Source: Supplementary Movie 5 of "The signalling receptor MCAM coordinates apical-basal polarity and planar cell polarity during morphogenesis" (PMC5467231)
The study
The authors ask what the membrane receptor MCAM does in cell polarity, lumen formation and cilia, using cultured HEK293 cells, zebrafish and Xenopus embryos. In zebrafish they study Kupffer's vesicle (KV), a transient, fluid-filled, ciliated organ involved in left-right patterning.

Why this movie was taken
It is part of the test of fluid flow inside the KV. The embryo is an mcam morphant: an mcam morpholino was injected into the yolk at the 500-1,000 cell stage to target the dorsal forerunner cells, which form the KV. At the 6-8 somite stage, embryos were dechorionated and mounted in 1% low-melt agarose, and fluorescent beads (0.5-2 µm) were injected into the KV as flow tracers. Imaged with a 40x lens. Single greyscale panel with no labels; the large round outline near the centre is presumably the KV. Frame interval, embryo orientation and scale are not given. The companion Movie 4 shows a control morphant.

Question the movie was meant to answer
How do the beads inside the KV move in an mcam morphant?

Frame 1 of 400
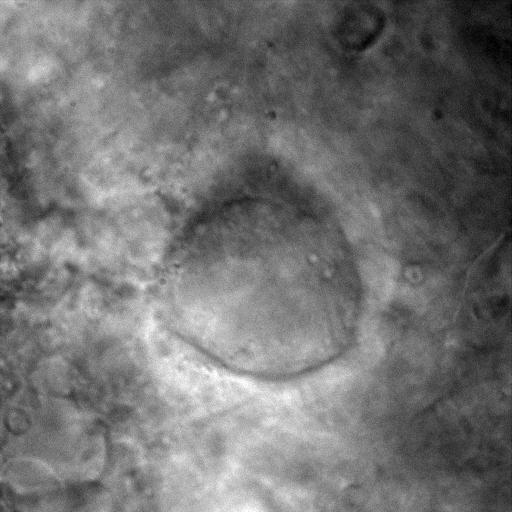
The Kupffer's vesicle is a closed epithelial sac in the tail region, built from dorsal forerunner cells that polarise, gather their apical faces around a shared lumen and pump in fluid. In wild-type embryos, each lining cell extends a cilium into that lumen; most are motile, but around a fifth are not (PMC4980428). The cilia are tilted and more numerous dorsally and anteriorly, so their rotation adds up to a circulating, typically counter-clockwise flow in dorsal view, which biases left-sided gene expression. This depends on apicobasal polarity, lumen size, and cilium number, length and beating, so losing MCAM in these cells could weaken flow at any of these steps. The injected beads test the result: steady circulation means cilia are driving the fluid together, whereas jitter or aimless drift would mean they are not.

Here the morphant cells have enclosed a lumen, so the knockdown has not abolished the vesicle. Refraction at the tissue-fluid boundary outlines a fairly smooth but slightly angular cavity, sharp along one side and blurred by overlying tissue elsewhere. Two small bright particles inside it, near one wall, are probably beads; the dark granules at the opposite margin could be beads or cell debris. Cilia are not resolved, and a single frame cannot reveal flow.

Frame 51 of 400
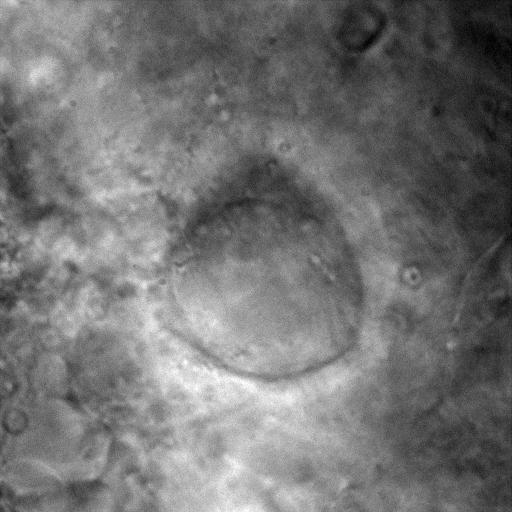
The morphant vesicle does contain free particles that travel. A faint one, probably a bead, moves along the granule-lined margin toward the pointed end over about frames 6-29. A clearer one, possibly the same bead, then crosses the lumen below the pointed end over about frames 36-51. It follows a jagged arc toward the two paired particles and covers nearly a third of the lumen's width before it is lost. Its steps mostly run the same way, more than a random walk would suggest, so some current may carry it. Brownian jitter, which free beads of this size should show, adds to the motion, and one short arc is not a circuit. The fluid is therefore not simply still, but no sustained circulation appears.

The paired particles stay beside their wall, shifting only slightly toward it while their outlines lengthen. They neither travel nor wander as free beads should, so they are probably stuck to the lining or are surface features.

The surrounding tissue is not still. Outside the vesicle, a small granule drifts steadily toward its pointed end by about a sixth of the lumen's width, changing from dark spot to ring, probably as its depth shifts. The vesicle keeps its shape, so its lining appears to be holding the lumen.

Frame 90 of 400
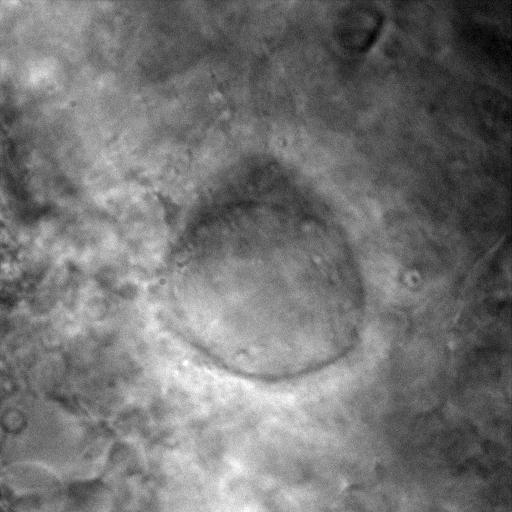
The morphant vesicle now shows no particle travelling through its fluid: the bead that crossed the lumen is gone from view, probably out of the focal plane or lost beside the paired particles it was approaching. The upper of those two, nearer the pointed end, keeps its place, while its partner edges a little further toward the wall and dims. The dark granules at the opposite margin stay put, and are probably attached to the lining or lie in the tissue around it, so their stillness says little about the fluid. The lack of any second passage suggests either that few beads are suspended or that no steady current keeps bringing them round.

The lining still holds the lumen, with no visible collapse or swelling. The paired particles have lost their elongated look, and fine lines inside the nearby wall have faded, probably because the tissue has shifted slightly in depth.

Outside, the ring-like granule beyond the pointed end has moved slightly away from the vesicle. Cell outlines on the blurred side keep changing gradually, consistent with slow tissue rearrangement, although the depth shift could contribute.

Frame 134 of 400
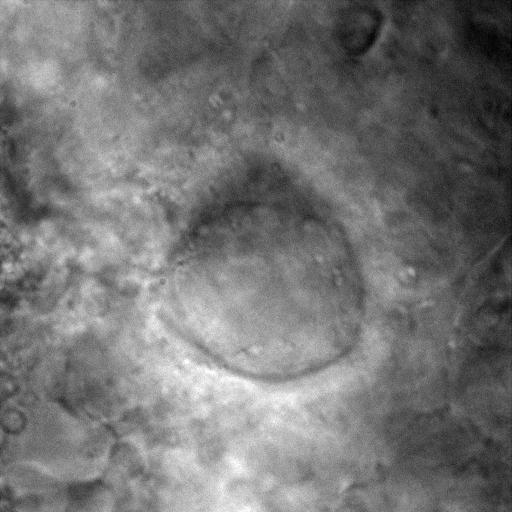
The morphant vesicle shows no circulating bead over this stretch. Of the paired particles inside the lumen, the one nearer the pointed end stays beside the wall and dims. The other shifts toward the wall by about its own width and becomes a dark-rimmed ring, then settles. That slow, one-way displacement is more than the wall itself moves, so this particle is probably creeping along the lining or being viewed at a new depth, not riding a current. The dark granule at the opposite margin is fixed. Specks become clearer just inside the rounded wall opposite the pointed end, and a faint bright spot begins to emerge over the cavity; none is seen arriving, so they are probably lining features or settled beads coming into focus.

The cells outside are more active than the vesicle. On the blurred side, a darker cell or cell group gains a distinct upright border with its paler neighbour and changes outline progressively, consistent with slow cell rearrangement in the tail region. Some of this may be change in depth, because a ring-like granule beyond the sharper wall also turns into bright spots. Meanwhile the lumen keeps its size and shape, so the lining still seals it.

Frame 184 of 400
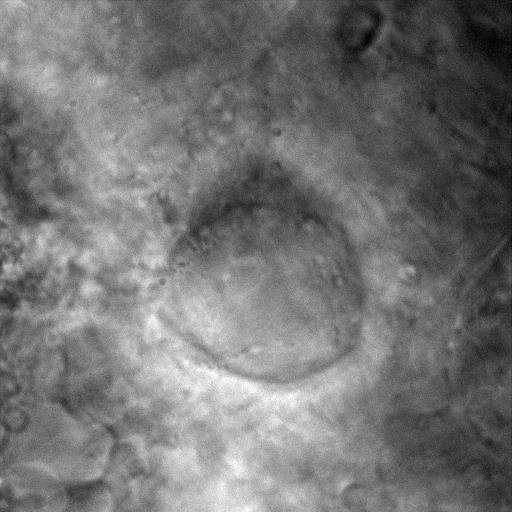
The morphant vesicle shows no circulating bead over this stretch. The paired particles stay beside the same wall, now fainter, and the granule at the opposite margin has not moved. Just inside the lumen from that granule, short rod-like dark structures become clearer along the lining. They could be protrusions, debris or stuck beads; cilia are a guess that this image cannot support. The bright spot over the cavity gains contrast and stays put. Steady cilia-driven flow should carry suspended beads on, so these are more likely attached or lining features brought into view by a slow depth shift. The granule beyond the pointed end changes from ring to dark spot over the same period, which supports that reading. The free bead seen early has had no successor so far, so flow looks weak or intermittent, or few beads remain suspended in the focal plane.

The vesicle keeps its size and angular outline, so the lining continues to hold the fluid. In the tissue on the blurred side, large pale cells show clearer, more rounded borders, perhaps from slow shape change, although the depth shift could produce some of this.

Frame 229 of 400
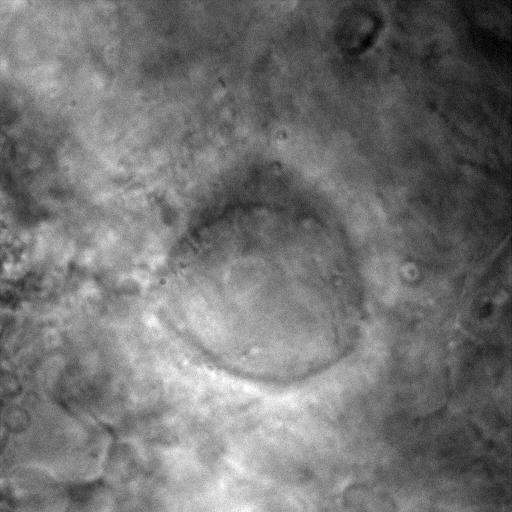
The morphant vesicle shows no circulating bead here: the paired particles stay beside their wall, one as a fading bright dot and the other as a dark-rimmed ring. The dark granule at the opposite margin is fixed, and the structures lining the cavity near it keep their arrangement. The bright spot over the cavity looks elongated for a time but stays in place at about the same contrast, which suits an attached bead or lining feature better than one carried by fluid. The absence of any passing bead fits weak or intermittent ciliary flow, but so few free tracers have been seen that beads being stuck or out of the focal plane would look the same.

The lumen keeps its size and angular outline, so no net swelling or leakage is evident. Outside, the granule beyond the pointed end shifts slightly and becomes a ring again, while another beside the vesicle sharpens into a ring. Such changes on different sides suggest slow tissue movement through focus. The large pale cells keep their neighbours as their borders change subtly, giving no clear evidence of rearrangement here.

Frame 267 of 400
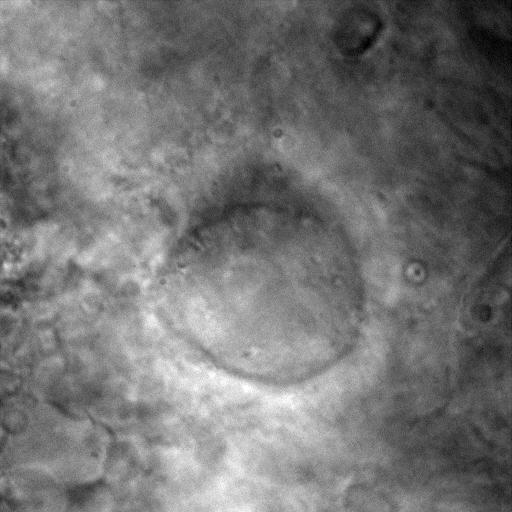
The morphant vesicle shows no circulating bead in this interval. The paired particles stay beside their wall, the dark granule at the opposite margin is fixed, and the nearby lining structures darken without changing their arrangement. The bright spot over the cavity regains a round outline without gaining much contrast or travelling, so it is probably a surface feature or attached bead. The result still fits weak or intermittent ciliary flow, but no suspended bead passes here to test it directly.

The lining keeps the lumen's size and angular outline while the surrounding tissue shifts. The ring-like granule beside the vesicle moves gradually away from it and gains a bright centre, whereas the one beyond the pointed end shifts a little further in the opposite sense and turns from ring to dark spot. These opposed movements argue for local tissue displacement, not only whole-sample drift, although a change of depth also contributes. On the blurred side, one small cell gains a darker edge, but its neighbours stay in place, so rearrangement is not clear.

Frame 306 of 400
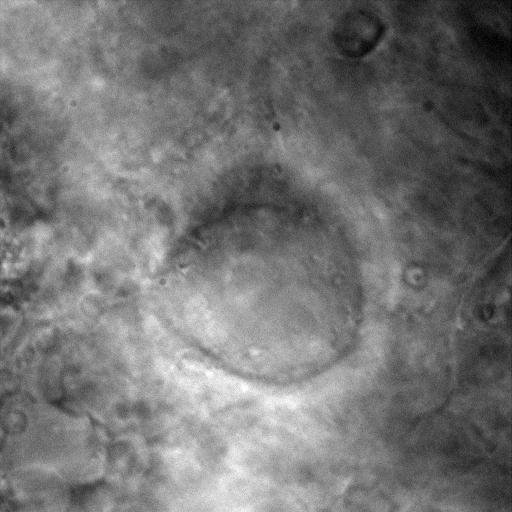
The morphant vesicle shows no directed circulation here. The paired particle nearer the pointed end brightens briefly and then dims below its earlier level, while its dark-rimmed partner stays beside the wall; neither sets off along a path. The dark granules at the opposite margin keep their places. The bright spot over the cavity also stays put with almost unchanged contrast, as expected of something attached to the lining or lying in overlying tissue. No free bead crosses the lumen in this stretch, so weak or intermittent ciliary flow remains plausible but has nothing new to test it.

The outside tissue keeps moving around a lumen of steady size and shape. The granule beyond the pointed end darkens and moves a little further from the vesicle, while another at the vesicle's margin barely shifts, so the tissue is probably sliding locally. On the blurred side, an upright cell border breaks up and slanting, curved outlines replace it over several steps. These cells may be changing shape or contacts, as expected in a remodelling tail region, although a different depth coming into focus could also produce this.

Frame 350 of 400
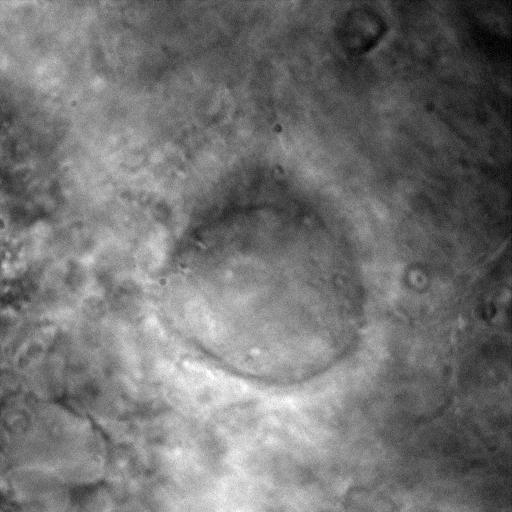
The morphant vesicle shows one more faint particle on the move. Over about frames 340-347 it crosses the part of the lumen nearest the pointed end and heads toward the lining, covering a little over a tenth of the lumen's width before it is lost. This is probably a suspended bead. It could be carried by a local current or by Brownian motion, and the run is too short to separate them; it is not a turn around the vesicle.

The fixed objects do not follow it. The bright spot over the cavity dims slightly and recovers in about the same place, so it is probably on the lining or in overlying tissue. The paired particle nearer the pointed end fades until it is no longer distinct, while its dark-rimmed partner and the dark granule at the opposite margin hold their places.

The lining holds the lumen's size and angular outline. The granule beyond the pointed end stops moving away and shifts slightly back and sideways, much as the granule at the vesicle margin and the ring-like granule beside the vesicle also shift a little. On the blurred side, two dark round bodies blur into one elongated patch, while a small rounded outline beside the large pale cell fades. Cells there may be changing shape, but a depth shift could explain both.

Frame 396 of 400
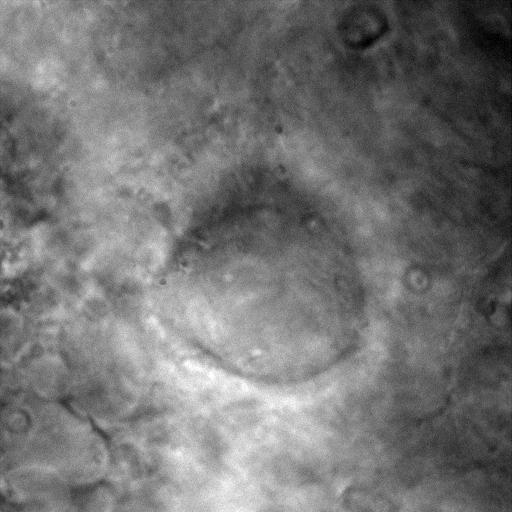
The morphant vesicle ends with a sealed lumen and no sustained circulation. No bead travels across it in this stretch. Only the dark-rimmed member of the former pair remains distinct, and it, the bright spot over the cavity and the granules along the opposite margin hold their places. A granule on the lining near the pointed end becomes a clearer ring without circulating, again suggesting a fixed object changing focus. The lumen's steady outline shows only that this lining can hold fluid with MCAM reduced; it does not show that the vesicle's size or the polarity of its cells is normal. Failed circulation could come from a small lumen or from cilium number, length, beating or orientation, and cilia are unresolved.

On the blurred side, a pale rounded outline gradually appears beside the large pale cells while the neighbouring dark elongated patch fades. A cell may be bulging or moving into this plane, although a depth shift could also reveal it. The granules outside the vesicle barely move, so there is little bulk tissue displacement here.

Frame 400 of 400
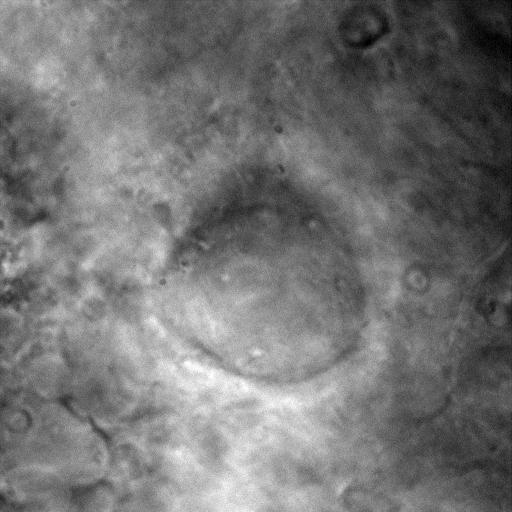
The morphant vesicle barely changes over these last four frames, and nothing circulates inside it. The remaining dark-rimmed particle beside the wall and the granules along the opposite margin keep their positions. The bright spot over the cavity tightens and edges very slightly toward those granules. That could be a loosely held bead, a little Brownian motion or overlying tissue shifting, but it is far too little to indicate a current around the lumen. So short an interval adds little evidence about ciliary flow.

The lumen keeps its outline, and the cells outside keep their contacts.

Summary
Dorsal forerunner cells form the Kupffer's vesicle: they polarise, enclose a lumen and pump fluid into it. In wild-type embryos their motile cilia circulate that fluid, biasing left-right gene expression. This morphant vesicle has a closed lumen at frame 1 and keeps nearly the same size and angular outline to frame 400, so its lining at least seals. The frame interval and scale are unknown, so no speed can be given in real units.

A few faint particles, probably free beads, do travel inside it. One moves along the granule-lined margin (about frames 6-29), one crosses below the pointed end over nearly a third of the lumen's width (about frames 36-51), and one makes a shorter run near the pointed end (about frames 340-347). None completes a turn. The other candidates are stuck or fixed: the dark granule at one margin never moves, one of the paired particles shifts about its own width toward the wall by frame 134, the other fades out by about frame 340, and a bright spot emerges over the cavity from about frame 100 and stays. Outside, one granule drifts toward the vesicle's pointed end by about frame 51 and is mostly back by frame 160, so tissue moves or changes depth around a steady lumen.

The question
Beads in this morphant show no sustained circulation; a few make brief, partial runs and most particles stay put. The companion control looks very different: many beads travel in consistent curved paths, almost all in the same rotational sense, throughout the movie. The control vesicle is also about twice as wide in the frame, if magnification is the same. The loss of organised circulation therefore fits an MCAM effect on the vesicle, and a small lumen is one candidate cause: a threshold lumen size has been linked to robust flow (PMC6107537). Cilium number, beating or orientation are others. The morphant's longest run is about as fast per frame as control beads, so the fluid is not shown to be still. Few tracers are visible here, which may exaggerate the difference. One embryo of each kind cannot establish the cause.

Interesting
First, the bead crossing at about frames 36-51 moves more consistently in one direction than a random walk of the same steps. It could ride a weak or local ciliary current, or be a chance Brownian run. My confidence is high that it moves and low on the cause. Many fluorescent beads tracked at a known frame rate, before and after blocking dynein, would separate these.

Second, bright particles lie just inside the sharper wall, clearer from about frame 111 to frame 400, barely moving. Beads may settle or stick where flow is weak, or these may be lining granules. My confidence is moderate that they are fixed, low that they are beads. Imaging bead fluorescence with a membrane marker, in morphants and controls, would tell.

Third, a large rounded body outside the vesicle, beyond the pointed end, keeps its place while its outline changes from angular to round and back (frames 1, 306, 400). It could be a cell changing shape, a dying cell or a changing optical section. I have low confidence. Membrane-labelled z-stacks with a cell-death marker would test this.

